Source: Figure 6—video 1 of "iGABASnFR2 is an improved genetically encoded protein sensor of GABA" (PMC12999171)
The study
The authors mutate an earlier GABA sensor, screen the variants in cultured neurons, and test selected ones in retina, brain slices and living mouse cortex.

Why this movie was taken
It is part of the in vivo test with sensory stimulation. Cortical neurons of an anaesthetised mouse express iGABASnFR2 (AAV9, hSyn promoter), a surface-anchored sensor whose fluorescence rises when it binds extracellular GABA. The barrel cortex is imaged by two-photon microscopy (910 nm) through a cranial window, about 150 µm deep (layers 1-2). Single panel, region 200 × 30 µm, no scale bar visible. The false colour shows ΔF (F minus baseline F₀); no colour scale is given, but dark blue is presumably low and green to yellow higher. A red dot marks the onset of a brief whisker stimulus (four air puffs at 20 Hz, about 200 ms, contralateral side). Resonant scanning at 1 kHz per the caption, shown with a 250 ms sliding average to reduce heartbeat-related noise. The printed clock runs from 0.00 to 5.25 s.

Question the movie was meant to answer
Does the sensor signal in barrel cortex change around a brief whisker stimulus, and if so, when, where and for how long?

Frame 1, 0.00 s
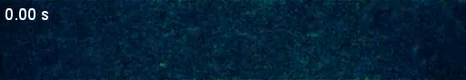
The barrel cortex is at rest here, before any whisker stimulus: no onset mark is shown, and iGABASnFR2 ΔF is low across the whole strip. Because ΔF has the baseline subtracted, this does not mean GABA is absent, only that extracellular GABA is near its reference level. The tissue is upper cortex, layers 1-2, where apical dendrites of pyramidal cells mingle with axons of local inhibitory interneurons. The neurons carry the sensor on their surface, so it reports GABA reaching the extracellular space around them, not inhibitory current or spiking.

From other work, whisker deflection drives trigeminal brainstem, then thalamus, then barrel cortex, where excitation recruits interneurons within milliseconds to tens of milliseconds. They release GABA at synapses and, for neurogliaform cells, more diffusely; GAT transporters on axons and astrocytes then clear it. The air puffs test whether this release is detectable in vivo, and whether it is local or widespread.

The faint grain outlines no cell bodies or processes, as expected of sensor spread through dense neuropil, though much of it is probably photon noise. The slightly higher signal mid-strip could be spontaneous GABA fluctuation, but uneven illumination or expression is as likely. The 250 ms averaging will blur the timing of any response onset.

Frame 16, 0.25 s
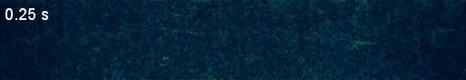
The barrel cortex is still at rest: no stimulus mark has appeared, and iGABASnFR2 ΔF stays low across the neuropil, so average extracellular GABA has not measurably moved from its reference level.

One small elongated patch, roughly 10 µm long and well to one side of the strip's middle, is brighter than a quarter second ago. It could be spontaneous GABA release along a short stretch of dendrite or axon, since interneurons also fire without sensory input. A brightly labelled process shifting slightly with heartbeat or breathing would look similar in a ΔF image, and one time point cannot separate the two.

A second, smaller spot now stands about 3 µm from where one stood at 0.00 s, while the earlier one has nearly faded. Two neighbouring sensor-rich points swapping prominence fits a small tissue movement better than photon noise. The edges of the strip also remain dimmer than its middle, which favours uneven expression or illumination over a passing GABA fluctuation. Any stimulus response must stand out from these small local variations.

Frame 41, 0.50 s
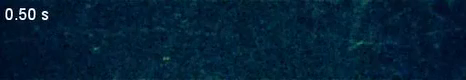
The barrel cortex remains unstimulated, and iGABASnFR2 reports no tissue-wide change in extracellular GABA: there is still no onset mark, and ΔF across the neuropil stays low.

The elongated patch has kept its place and shape for another quarter second and now continues as a faint thin line, so it probably follows a sensor-bearing dendrite or axon. That persistence makes a single brief synaptic release less likely, although repeated or slowly cleared GABA release could also sustain it. A faint band crossing the neuropil beside it has brightened a little. A small rise in ambient GABA would look like this, but so would slight tissue movement.

The paired spot also persists, which supports a fixed sensor-rich structure, while another small spot has appeared far from the patch. Since baseline subtraction should cancel steady fluorescence, these structures probably stand out because small movements and photon noise are largest where sensor is abundant. They are not evidence of coordinated inhibition.

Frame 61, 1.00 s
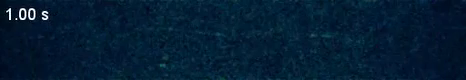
The barrel cortex is still unstimulated after a full second, with no onset mark, and iGABASnFR2 shows no sustained, tissue-wide change in extracellular GABA across the neuropil.

The elongated patch was still present at 0.75 s and has now gone, along with the faint band beside it. A short, thin segment roughly 15 µm away, probably another dendrite or axon, stands out instead. The paired spot has dimmed while its close neighbour has brightened, and the more distant spot has faded too. The segment and the neighbouring spot both lie near points already bright at 0.00 s, so the tissue has partly returned to that earlier pattern. GABA release ending at one site and starting at another, followed by uptake, could produce one exchange. So many separated structures swapping together, and swapping back, fits better with a small tissue movement, probably in depth, perhaps from breathing. This weakens the earlier suggestion of repeated or slowly cleared release at the patch.

These local flickers set the background: a convincing whisker response should be larger, more widespread, or consistently timed to the puffs.

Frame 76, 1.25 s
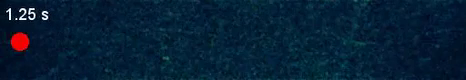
The whisker stimulus now begins, and extracellular GABA in the barrel cortex shows no response yet. iGABASnFR2 ΔF is slightly higher across the neuropil than at 1.00 s, by a similar amount along the whole strip, but this only brings it back to its level at 0.00-0.50 s. The rise is therefore within the resting fluctuation.

Whisker input should reach cortex within tens of milliseconds, and interneurons soon after. But the four puffs last about 200 ms and the signal is averaged over 250 ms, so this time point may mix pre-stimulus and early response activity and cannot give a latency.

The thin segment bright at 1.00 s has faded, and the elongated patch seen from 0.25 to 0.75 s has faintly returned in its old place. The paired spot is again brighter than its close neighbour, as it was then. The tissue has thus swung back towards its earlier pattern, which supports a recurring small movement, perhaps breathing, over separate GABA releases. These structures are not evidence of whisker-evoked release.

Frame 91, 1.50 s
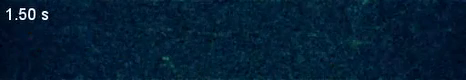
A quarter second after stimulus onset, extracellular GABA in this patch of barrel cortex shows no clear rise. The onset mark has gone and the four puffs should be over or nearly so, yet iGABASnFR2 ΔF across the neuropil is slightly lower than at 1.25 s and within its pre-stimulus range.

Interneurons may well have fired already, as whisker input normally recruits them within tens of milliseconds. In wide-field iGABASnFR2 imaging of anaesthetised mice, averaged over 40 trials, sensory-evoked signals began about 75-150 ms after the stimulus (PMC12358812). A response that early may be present here but too small to show in this small field, or stronger release in layers 1-2 may come later. The 250 ms averaging could also hide a small, early rise.

The thin segment persists but is shorter and dimmer, and the small spot now has a faint oblique extension, probably part of the same sensor-bearing process. Both were visible before or at onset, so neither shows evoked release.

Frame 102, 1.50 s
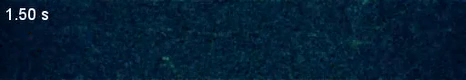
No new cortical time has passed here. The clock still reads 1.50 s and the iGABASnFR2 pattern is unchanged across the neuropil, including the small spot with its oblique extension and the fading thin segment, so this is probably the same averaged time point held on display. The stillness therefore says nothing about whether GABA is being released, held steady or cleared, and it adds no support to the lack of a clear response a quarter second after whisker stimulus onset.

The movie appears to advance in 250 ms steps, matching the averaging window. A brief whisker-evoked GABA transient, released and taken up within tens of milliseconds, would be diluted within one step. A rise lasting several hundred milliseconds, from summed release or slower diffuse release by neurogliaform cells, should still show at the next clock times.

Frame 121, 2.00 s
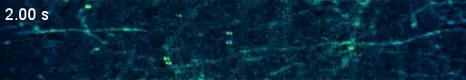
Extracellular GABA now appears to rise around many neurites in the barrel cortex, the first change clearly above the pre-stimulus flicker. By 1.75 s, half a second after the onset mark, iGABASnFR2 ΔF outlines separate branching processes across the strip. By 2.00 s about a fifth of the imaged area is clearly above its resting level, against almost none at 1.50 s, with thin dendrites or axons traceable for roughly 60-100 µm.

Whisker input probably recruited many interneurons, whose summed or diffuse release outlasted the puffs. In cortical slices, bursts of release leave extracellular GABA raised for up to about a second (PMC13735383). The processes probably stand out because they carry more sensor: ΔF is not normalised, so they need not be the release sites. One segment lighting up after another likewise does not show GABA travelling along it.

Stimulus-linked tissue movement also contributes. Dark edges flank some structures, and segments that stood out at 1.00 s now fall below their resting level, which added GABA cannot explain. Gain nevertheless covers several times more area than loss, which favours GABA for at least part of the rise. Averaging still obscures the true latency.

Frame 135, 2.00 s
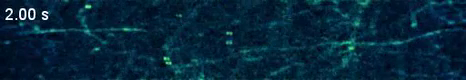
The barrel cortex has not moved on in time: the clock still reads 2.00 s and iGABASnFR2 ΔF is unchanged along every neurite, so this is the same averaged time point held on display. The steady glow therefore does not show that extracellular GABA has reached a plateau, or that release is balancing uptake by GAT transporters.

The held view does help separate likely GABA signal from movement. Near the middle of the strip, ΔF falls in a patch directly beside the compact paired spots, on tissue that was brighter at 1.00 and 1.50 s. The gap between the spots is no darker than ordinary neuropil. Loss beside gain is what a bright structure leaves when it shifts from its baseline position; GABA binding alone would not readily explain it. The long, thin dendrites or axons instead show gain along their length without an equally strong dark edge. That rules against a simple sideways shift there, although movement in depth could still brighten them. Whether the signal then decays at the next clock times will be more telling.

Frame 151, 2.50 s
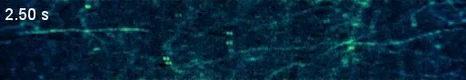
Extracellular GABA appears to stay raised around the barrel cortex neurites through 2.50 s, about a second after the puffs should have ended. iGABASnFR2 ΔF is at its strongest so far at 2.25 s, when a branching or crossing point of processes brightens and nearby oblique segments stand out. By 2.50 s these have dimmed slightly, but the long dendrites or axons remain bright, so the rise has levelled off with no clear tissue-wide decay.

The 250 ms averaging cannot stretch a brief event this long. Continued interneuron firing, slow diffuse release or GABA lingering outside synapses could each sustain it. In cortical slices, GABA after a ten-pulse burst took about a second to fall, while iGABASnFR2's own decay was estimated at about 66 ms (PMC13735383), so sensor unbinding is an unlikely cause.

Movement remains an alternative: in mouse barrel cortex, vascular responses follow whisker-driven neuronal activity by 0.5-1 s (PMC11369082), and dilating vessels could displace neurites. The dark patch beside the paired spots persists. However, the long processes gain signal without an equally dark edge, so a simple sideways shift is an incomplete explanation.

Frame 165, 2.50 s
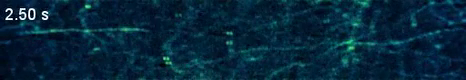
The barrel cortex has not advanced in time. The clock still reads 2.50 s and iGABASnFR2 ΔF is the same along every neurite, so this is one averaged time point held on display. The steady signal adds no evidence that extracellular GABA is being maintained, and says nothing about how fast GAT transporters are clearing it.

The spatial pattern still limits what can be concluded. ΔF is concentrated on a few long dendrites or axons and the branching or crossing point, while the neuropil between them stays much dimmer. A fairly even rise in GABA could produce this if those processes carry more sensor, so the bright points need not be release sites. A dark patch directly beside one compact bright spot suggests that local displacement contributes there. A gradual fall along the long processes at later clock times would fit GABA clearance, although tissue settling back into position could look similar.

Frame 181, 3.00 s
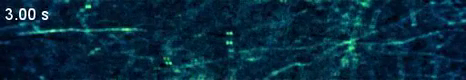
Extracellular GABA probably remains raised around the barrel cortex neurites 1.75 s after stimulus onset, and iGABASnFR2 ΔF is now the strongest so far, with no sign of the gradual fall expected from clearance. At 2.75 s the long process and the oblique segment are almost unchanged, while the neurite running away from the crossing point brightens slightly. By 3.00 s the long process and the oblique line are each more than a third brighter on the display, the fine neuropil around them also gains, and nearly a third of the strip is clearly above its resting level.

So broad an increase could mean renewed or still accumulating GABA. But a few structures do the opposite over the same quarter second: one compact cluster fades and the neurite running away from the crossing point weakens slightly. A further movement in depth, bringing many processes into focus and a few out, would produce both. A dark band along one side of the brightening process also points to movement, so this step should not be read as a second wave of release. The roughly 2 µm bump on this process could be a spine, a varicosity or a crossing neurite.

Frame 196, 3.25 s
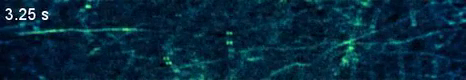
Extracellular GABA may be starting to fall around the barrel cortex neurites, two seconds after stimulus onset, but it is still above its pre-stimulus level. iGABASnFR2 ΔF weakens by a similar modest amount, about a tenth on the display, along the long process, the oblique line and the neurite running away from the crossing point. A cluster beside the crossing point holds its brightness or gains slightly, and the fine neuropil around it changes little.

GAT uptake and diffusion catching up with declining release would lower GABA at many sites together, which fits this shared loss. But the decline only partly undoes the abrupt brightening at 3.00 s, and tissue settling back in depth could also produce it; only continued decline would favour clearance.

The compact paired spots recur at several sites with the same side-by-side spacing, about 1.7 µm, so the pairing is more likely a scanning or processing effect than anatomy. My earlier reading of them as sensor-rich structures is therefore less secure.

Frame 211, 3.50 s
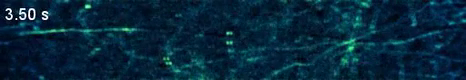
Extracellular GABA around the barrel cortex neurites probably remains above its pre-stimulus level 2.25 s after stimulus onset, but the fall suggested at 3.25 s has not become general. The cluster beside the crossing point dims clearly, reversing its earlier gain, and the long process fades slightly. Meanwhile, the neurite running away from the crossing point brightens again slightly along most of its length, and the oblique segment now seems to continue faintly toward that point. Averaged over all responding neurites, iGABASnFR2 ΔF is unchanged.

GAT uptake should lower GABA at neighbouring sites together, whereas here structures within tens of micrometres change in opposite directions. The brightest stretch at the crossing point shifts by only about 0.3 µm, and the field as a whole hardly moves sideways, so any movement is probably mainly in depth, bringing some processes into focus as others leave it. This weakens the 3.25 s case for clearance, although a slow decline could be hidden beneath the movement.

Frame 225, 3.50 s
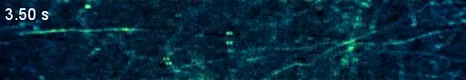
The barrel cortex has not advanced in time: the clock still reads 3.50 s and iGABASnFR2 ΔF is unchanged along every neurite, so this is one averaged time point held on display. It adds no evidence that extracellular GABA is being maintained or cleared 2.25 s after stimulus onset.

The held view does show one piece of anatomy. A broader, fainter process meets the long dendrite or axon, seems to continue weakly on its other side, and the long process has a local bright point where they overlap. Two sensor-bearing membranes within the same two-photon focal volume would add their signals, so this point is probably a crossing or a branch rather than a site of stronger GABA release. The long process is brighter still about 15 µm away, where no second process is visible. Overlap is therefore not the only cause of its bright points; a varicosity, a thicker stretch or better focus could also do this. The same caution applies to the brighter crossing point farther along the strip. A shared decline along crossing and non-crossing stretches at later clock times would be better evidence of clearance.

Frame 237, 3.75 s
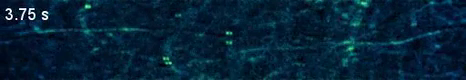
The iGABASnFR2 signal around the barrel cortex neurites drops sharply here, 2.5 s after stimulus onset, the largest fall so far, but too unevenly to be read as GABA clearance alone. ΔF along the long process falls by about a third on the display within a quarter second, the oblique segment almost disappears, and the fine neuropil around the crossing point and mid-strip dims. Uptake and diffusion outpacing a waning release would lower GABA at many sites together, and could account for part of this.

The neurite running away from the crossing point, however, loses only a few per cent, the curved process also stays visible, and the bump on the long process dims much less than its shaft. At the crossing point, the oblique line fades far more than the other, which favours two separate processes crossing over a branch. Such selective loss, with dark bands persisting, is better explained by movement in depth taking some processes out of focus. The paired spots hardly dim with the neurites, so they are poor GABA reporters.

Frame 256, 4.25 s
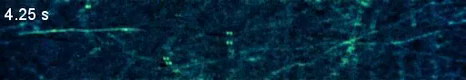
Extracellular GABA around the barrel cortex neurites has not kept falling: 3 s after stimulus onset, the drop seen at 3.75 s has largely reversed, which rules out completed clearance as its cause. By 4.00 s iGABASnFR2 ΔF recovers strongly along the long process, and a patch of neuropil near mid-strip brightens, then partly fades by 4.25 s. The oblique segment also returns and by 4.25 s can be followed almost to the crossing point.

Renewed GABA release could raise several sites, but the neurite running away from the crossing point weakens close to it as the oblique line there strengthens. This exchange fits two processes at slightly different depths, with tissue movement, perhaps from breathing, favouring one and then the other. Much of the fluctuation is therefore probably movement over a signal still above its pre-stimulus level. Any slow GAT-driven decline remains unresolved.

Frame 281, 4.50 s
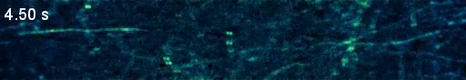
Extracellular GABA around the barrel cortex neurites probably still sits above its pre-stimulus level 3.25 s after whisker stimulus onset, with perhaps a slight fall in the neuropil between them. iGABASnFR2 ΔF dims modestly in the fine neuropil around and below the crossing point and along the long process, as GAT uptake would produce. Similar dips have reversed before, so this one is not yet evidence of clearance.

The exchange at the crossing point has now swapped back. The oblique line loses its link to that point, while the neurite running away from it regains a nearly continuous course and can be followed a short way out the other side. A shared change in GABA should not brighten one process as its immediate neighbour fades, so this strengthens the reading of two separate processes at slightly different depths, alternately favoured by tissue movement. The alternation adds no evidence of renewed release.

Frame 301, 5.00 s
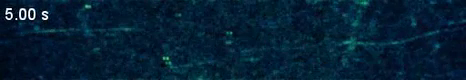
The iGABASnFR2 signal around the barrel cortex neurites falls substantially here, 3.5 to 3.75 s after stimulus onset, and extracellular GABA may be falling with it. By 4.75 s more than half of the remaining neurite gain has gone on the display: ΔF drops by nearly half along the long process, falls in the clusters at the crossing point and in the fine neuropil, and the oblique segment is lost. Unlike the drop at 3.75 s, which largely reversed within a quarter second, most of this one holds at 5.00 s, with only modest recovery along the long process.

The persistence and breadth fit GABA clearance. The abruptness fits it less well, since in cortical slices GABA declines over about a second after a burst (PMC13735383), and here it follows a long near-plateau. The neurite running away from the crossing point keeps its brightness close to that point while dimming farther out. This step also comes one second after the last drop and affects partly the same structures, so a change in focus probably contributes much of it. The mid-strip paired spots dim this time, so my 3.75 s statement that such spots do not follow the neurites was too general. Return to the pre-stimulus level is incomplete.

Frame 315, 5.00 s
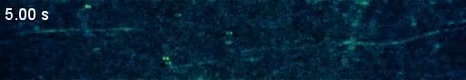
The barrel cortex has not advanced in time: the clock still reads 5.00 s and iGABASnFR2 ΔF is the same along every neurite, so this is one averaged time point held on display. The steadiness does not show that extracellular GABA has settled at a new level 3.75 s after whisker stimulus onset, or that GAT uptake has stopped.

What remains is uneven. The neuropil between processes is dim, while the long process, the crossing point and the neurite running away from it still stand out. Residual GABA around sensor-rich membranes could leave this pattern. So could processes that have not returned to their baseline position, and a dark band still runs beside part of that neurite. My statement that recovery is incomplete therefore holds for the fluorescence, but less securely for GABA itself.

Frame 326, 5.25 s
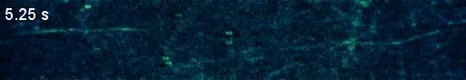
Extracellular GABA around the barrel cortex neurites does not fall further by 4 s after whisker stimulus onset, the movie's last time point, and the changes are again mixed. iGABASnFR2 ΔF gains slightly along the long process, and part of the oblique segment returns. Meanwhile, the neurite running away from the crossing point dims and becomes patchier, and the faint mid-strip neurite stays visible but broken. Renewed GABA release should not dim some processes as others nearby brighten, so tissue movement in depth is the likelier cause. The oblique segment's return means its loss at 4.75 s was probably partly a focus change, which weakens that step as evidence of GABA clearance.

Overall, the sensor signal rises clearly within 0.5 to 0.75 s of onset, spans many neurites, peaks 1.75 s after onset, and still keeps roughly 40% of its peak neurite gain on the display at the end. But by now areas below their resting level are about as extensive as areas clearly above it, which GABA binding cannot explain; displaced tissue or bleaching could. A sustained GABA rise probably contributes, but without an unstimulated control or a movement reference, its size and duration remain uncertain.

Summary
Whisker deflection is known to excite barrel cortex through brainstem and thalamus, recruiting interneurons within tens of milliseconds. They release GABA, which diffusion and transporters then clear; iGABASnFR2 on neuronal surfaces reports the GABA reaching the extracellular space. From 0.00 to 1.00 s the unstimulated cortex shows low ΔF with local flicker that swaps between neighbouring structures and partly swaps back. The puffs begin at 1.25 s, and at 1.50 s there is still no clear response. By 1.75 s signal rises along separate dendrites or axons, strengthens at 2.00 s, and peaks across the strip at 3.00 s. It declines modestly, dips at 3.75 s, largely recovers by 4.00 s, drops abruptly again at 4.75 s and stays partly raised at 5.25 s. A GABA rise outlasting the puffs, from prolonged release or slow clearance, probably contributes. However, neighbouring processes often change in opposite directions, and some structures fall below their resting level, so tissue movement, probably mainly in depth, also shapes the signal. The time course cannot be read directly as release and uptake.

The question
Partly answered. The sensor signal does change after the stimulus: 0.00 and 1.50 s are dim, whereas 2.50 s shows many bright neurites. When: a clear rise appears 0.5 s after onset (1.75 s), reaches about 70% of its maximum on the display by 2.00 s and peaks 1.75 s after onset (3.00 s), though 250 ms averaging prevents a true latency. Where: along thin processes and at their crossing point across most of the 200 µm strip, with weaker gain in some of the neuropil between and none in much of it. How long: at least 4 s, since at 5.25 s the neurites keep roughly 40% of their peak gain on the display. How much of this is GABA remains unclear, because the movie includes no unstimulated trial, movement reference or GABA-insensitive sensor.

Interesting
1. The rise becomes clear only 0.5 s after onset. Wide-field iGABASnFR2 signals, averaged over 40 trials under anaesthesia, began about 75-150 ms after sensory stimuli (PMC12358812). Slow diffuse release, perhaps from neurogliaform cells, could explain the delay; so could movement, since vascular responses in barrel cortex follow neuronal activity by 0.5-1 s (PMC11369082). Confidence in the visible delay is moderate; in either cause, low. Test with unaveraged trials, a GABA-insensitive sensor, vessel imaging and neurogliaform silencing.

2. Signal outlasts the puffs by seconds. Continued firing or slow GABA clearance could sustain it, as could displaced tissue. In cortical slices GABA took about a second to fall after a ten-pulse burst, while the sensor's own decay was estimated at about 66 ms (PMC13735383), so sensor unbinding is unlikely to explain it. The steps at 3.75 and 4.75 s, one second apart and partly in the same structures, suggest movement, perhaps breathing. Persistence is clear; its link to GABA is moderately likely. Test by partly blocking GAT-1 or GAT-3, recording interneuron activity and breathing, and varying stimulus length, with the same sensor control.

3. A few long neurites respond far more than the surrounding neuropil, while some points bright before the stimulus become darker than at rest. The neurites may carry more sensor, lie near stronger release or simply reveal movement; the dark points indicate that movement plays some part. Sensor abundance seems likeliest for the gain, with moderate confidence. Test by co-expressing a structural marker, calculating ΔF/F₀ after three-dimensional motion correction, and mapping inhibitory terminals on the same processes.

